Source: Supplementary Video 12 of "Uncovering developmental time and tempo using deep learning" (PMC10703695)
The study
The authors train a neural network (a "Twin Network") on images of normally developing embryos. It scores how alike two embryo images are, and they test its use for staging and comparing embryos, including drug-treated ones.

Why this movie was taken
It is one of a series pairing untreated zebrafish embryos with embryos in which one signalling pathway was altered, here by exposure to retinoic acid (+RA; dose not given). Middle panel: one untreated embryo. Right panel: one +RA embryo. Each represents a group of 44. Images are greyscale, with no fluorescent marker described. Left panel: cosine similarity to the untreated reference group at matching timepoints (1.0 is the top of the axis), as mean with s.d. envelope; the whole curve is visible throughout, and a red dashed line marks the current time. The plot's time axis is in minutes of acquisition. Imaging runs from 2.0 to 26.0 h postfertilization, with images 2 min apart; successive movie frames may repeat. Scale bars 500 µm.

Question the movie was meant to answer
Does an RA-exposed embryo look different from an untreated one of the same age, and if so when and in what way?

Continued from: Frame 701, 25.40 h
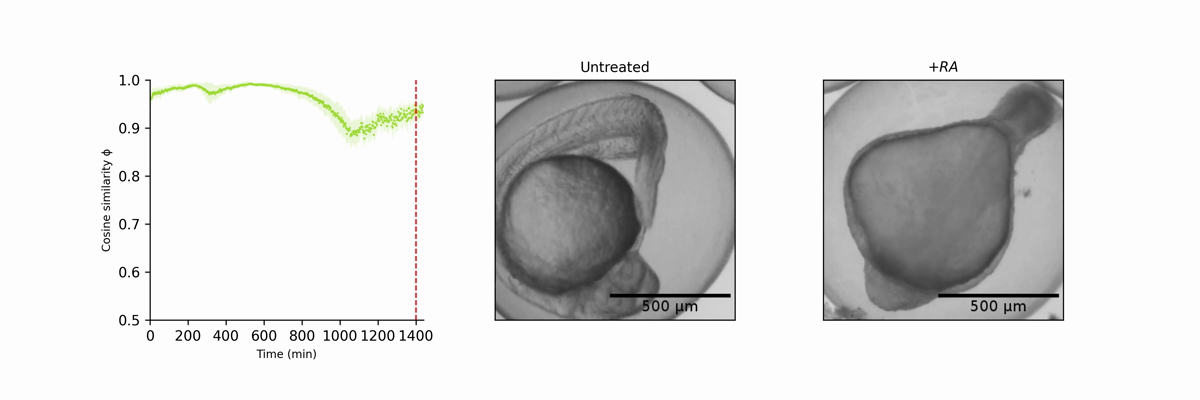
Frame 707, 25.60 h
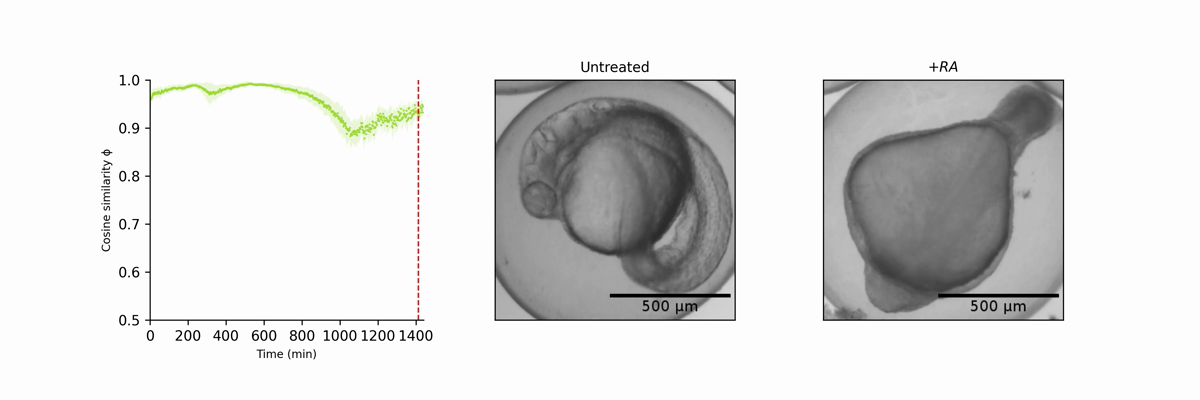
The untreated embryo is repositioning itself within minutes. Its head swings progressively around the chorion, about two-thirds of a turn in total between 25.40 and 25.60 h, most of it in two steps of roughly a quarter to a third of a turn. The tail also changes shape: sharply folded at first, it extends straight toward the head by 25.47 h, then curls under the yolk by 25.60 h. Bending plus turning fits repeated coils by trunk muscle pushing against the chorion, though individual contractions fall between images. The last move adds roll, so the eye now stands out at the front of the head, with folded brain walls behind it and the otic vesicle farther back. These folds probably mark brain subdivisions and their ventricles.

The +RA embryo still does not move or show comparable head structures, so anterior truncation and weak or absent motility remain likely, though decline cannot be excluded. Group similarity stays near 0.94, despite this marked difference in anatomy.

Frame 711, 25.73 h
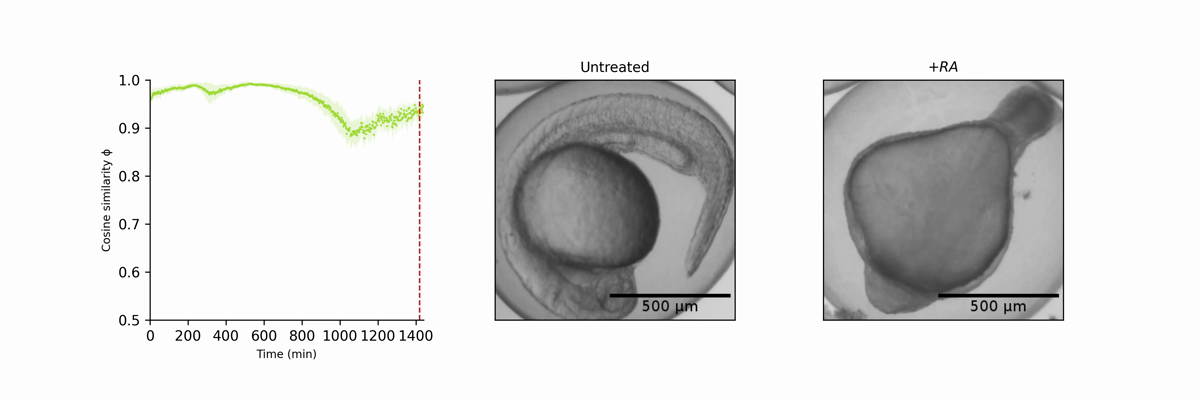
The untreated embryo keeps spinning itself inside the chorion, its head travelling about a third of a turn around the yolk in roughly eight minutes. Its tail changes shape on the way: curled under the yolk at 25.60 h, it is folded back toward the head by 25.63 h, then opens into a straight, tapered blade clear of the yolk by 25.73 h. Bending and unbending together fit repeated trunk muscle contractions. In other zebrafish work, early coils rely on electrically coupled spinal neurons, with glutamatergic inputs later giving rise to double coils (PMC4179717); single images cannot separate these here.

The opened profile shows slanted muscle blocks along the trunk and a yolk extension ending bluntly where the free tail begins, probably near the future anus. The two spots in the ear vesicle at 25.63 h again look like otoliths.

The +RA embryo remains still. Its trunk faces away from us, but its short, dark-tipped tail stump has no counterpart in this long, tapered tail or at earlier untreated stages, so its defect is more than a simple lag. Group similarity stays near 0.94, so the score appears to understate this anatomical difference.

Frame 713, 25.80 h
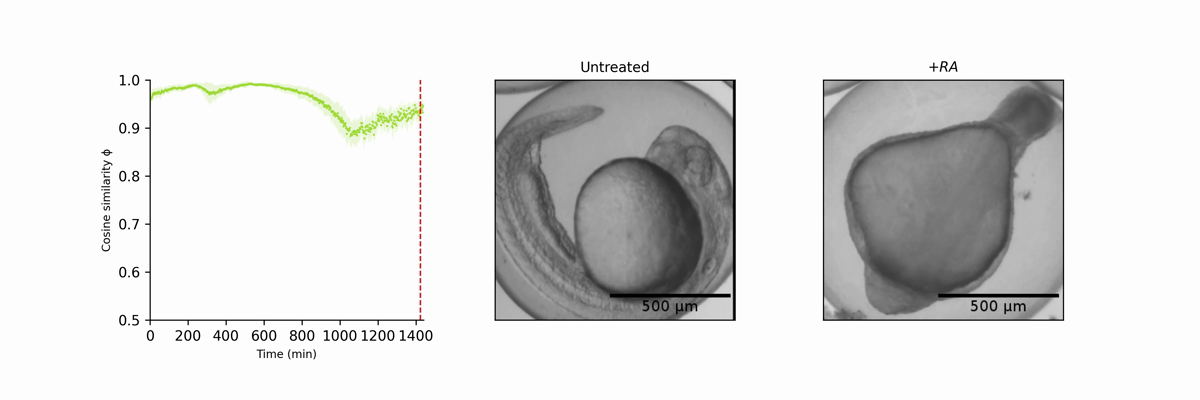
The untreated embryo turns again, carrying its head about a third of the way round the chorion between 25.73 and 25.80 h, less than the near half-turn it made soon after it began coiling. Head and tail move together and the body curves in the same sense, so this is mainly rotation in the plane of view, probably powered by one or more rapid trunk coils. The tail also bends at a sharper angle where the yolk extension ends, so the body flexed as well.

The new view lines up the head's sense organs: the eye shows internal contours, probably lens and optic cup, and a small ear vesicle with an otolith-like spot lies about four ear lengths behind it. In normal zebrafish this gap shrinks as the head straightens on the trunk; four lengths is roughly right for just over 24 h, so development appears on schedule.

The +RA embryo neither moves nor shows this eye–ear arrangement, and group similarity stays near 0.94.

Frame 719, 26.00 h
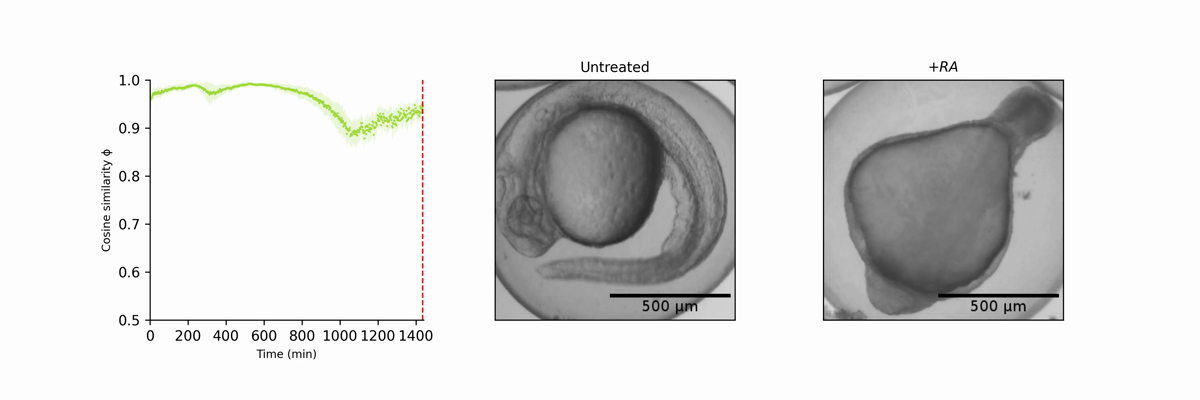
The untreated embryo is still coiling vigorously as the recording ends. Its head crosses to the opposite side of the chorion by 25.87 h, crosses back by 25.93 h with a strong roll, then returns by 26.00 h to nearly its 25.87 h pose. Reversible flips like these fit repeated trunk muscle contractions, with the chorion probably favouring a few resting positions. The roll exposes the eye obliquely beside the brain folds, and a thin, clear margin around the tail tip is probably the median fin fold. Two otolith-like spots reappear in the ear vesicle at 25.87 h.

The +RA embryo remains still and intact, with no recognizable eye, ear or yolk extension; its trunk lies behind the yolk, so whether the somites seen at 16–17 h became muscle cannot be judged. RA was compatible with gastrulation, axis formation and trunk segmentation here, but head and tail became severely abnormal, probably through misregulated RAR targets. Its immobility could still reflect wedging or decline. Group similarity ends near 0.94. The main fall lies between about 14 and 20 h; the partial recovery is not evidence of rescue, and the Wnt-inhibited group's score recovers similarly.

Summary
A zebrafish embryo divides its blastoderm, spreads it over the yolk, then converges and extends it into a head-to-tail axis; graded RA, acting through nuclear receptors, normally helps pattern that axis. Both embryos cleaved from 2 h, flattened by about 5 h and turned their animal pole toward us by 6 h. Rims resembling the germ ring appeared by 6.5–7 h and closed by about 9 h.

The untreated embryo showed axis bulges by 10.5–11 h, somites from about 12.5–13 h and a free tail by 16 h. A yolk extension followed by 19 h, a visible body bend at 20.25 h, and a new pose in almost every view after that. Eye and ear became recognizable.

The +RA embryo also formed an axis, hidden until it rolled at about 12.1 h, and segmented its trunk: at least five somites are clear at 16.4–16.8 h. At about 17 h the trunk left the profile, probably rolling behind the yolk. A short projection, probably the tail, grew outward, then narrowed and steadily darkened; no eye or ear ever became visible. It barely moved. Altered RAR-dependent patterning probably contributed.

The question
Yes, but the movie answers only partly. Group similarity stays at 0.97–0.99 to about 12 h, slips to 0.98 by 14.5 h, bottoms near 0.89 at about 19.6 h and ends near 0.94. The 12.03 h difference in outline was largely orientation. By 17–20 h the +RA embryo has a short projection and no visible eye or yolk extension, and these differences persist to 26 h; its missing somites after 17 h are a matter of view. The timing of the fall is clear for the group, but anatomy comes from one embryo per condition. The study's Wnt- and Shh-inhibited groups fall to about 0.90 near 20–22 h, so part of the trough may come from posture, as untreated embryos begin to move, rather than from RA. No untreated-versus-untreated curve, dose or vehicle information is given here, so effect size and cause remain uncertain.

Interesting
First, the +RA embryo stayed still while the untreated one coiled, although its trunk had segmented. Somites do not guarantee movement: zebrafish dusp27 mutants form them yet are nearly paralysed (PMC3917250). Failed muscle maturation or spinal circuits, wedging or decline could each explain it. I am confident of the stillness, not its cause. Dechorionation, fast video, touch tests, viability checks and muscle and motor-neuron labelling would separate these.

Second, trunk segmentation and some tail outgrowth went ahead while no eye or ear became visible. Head patterning may be more sensitive to excess RA: in zebrafish, Cyp26a1 degrades RA in the anterior neural plate and so protects it from posterior transformation (PMC4784732). The late dark knob could be compaction or degeneration. My confidence is moderate, because the view hides part of the head and end identities are inferred. Staining for *otx2*, *myod* and *tbxta*, a cell-death assay and timed RA washout would test it.

Third, similarity dipped near 7 h, then recovered. The Shh-inhibited group dips about as low at the same time, so a lag caused by RA is less likely than an effect of orientation or stage spread as the germ ring appears; confidence is moderate. Oriented time-lapse with germ-ring markers, plus an untreated-versus-untreated curve, would tell.

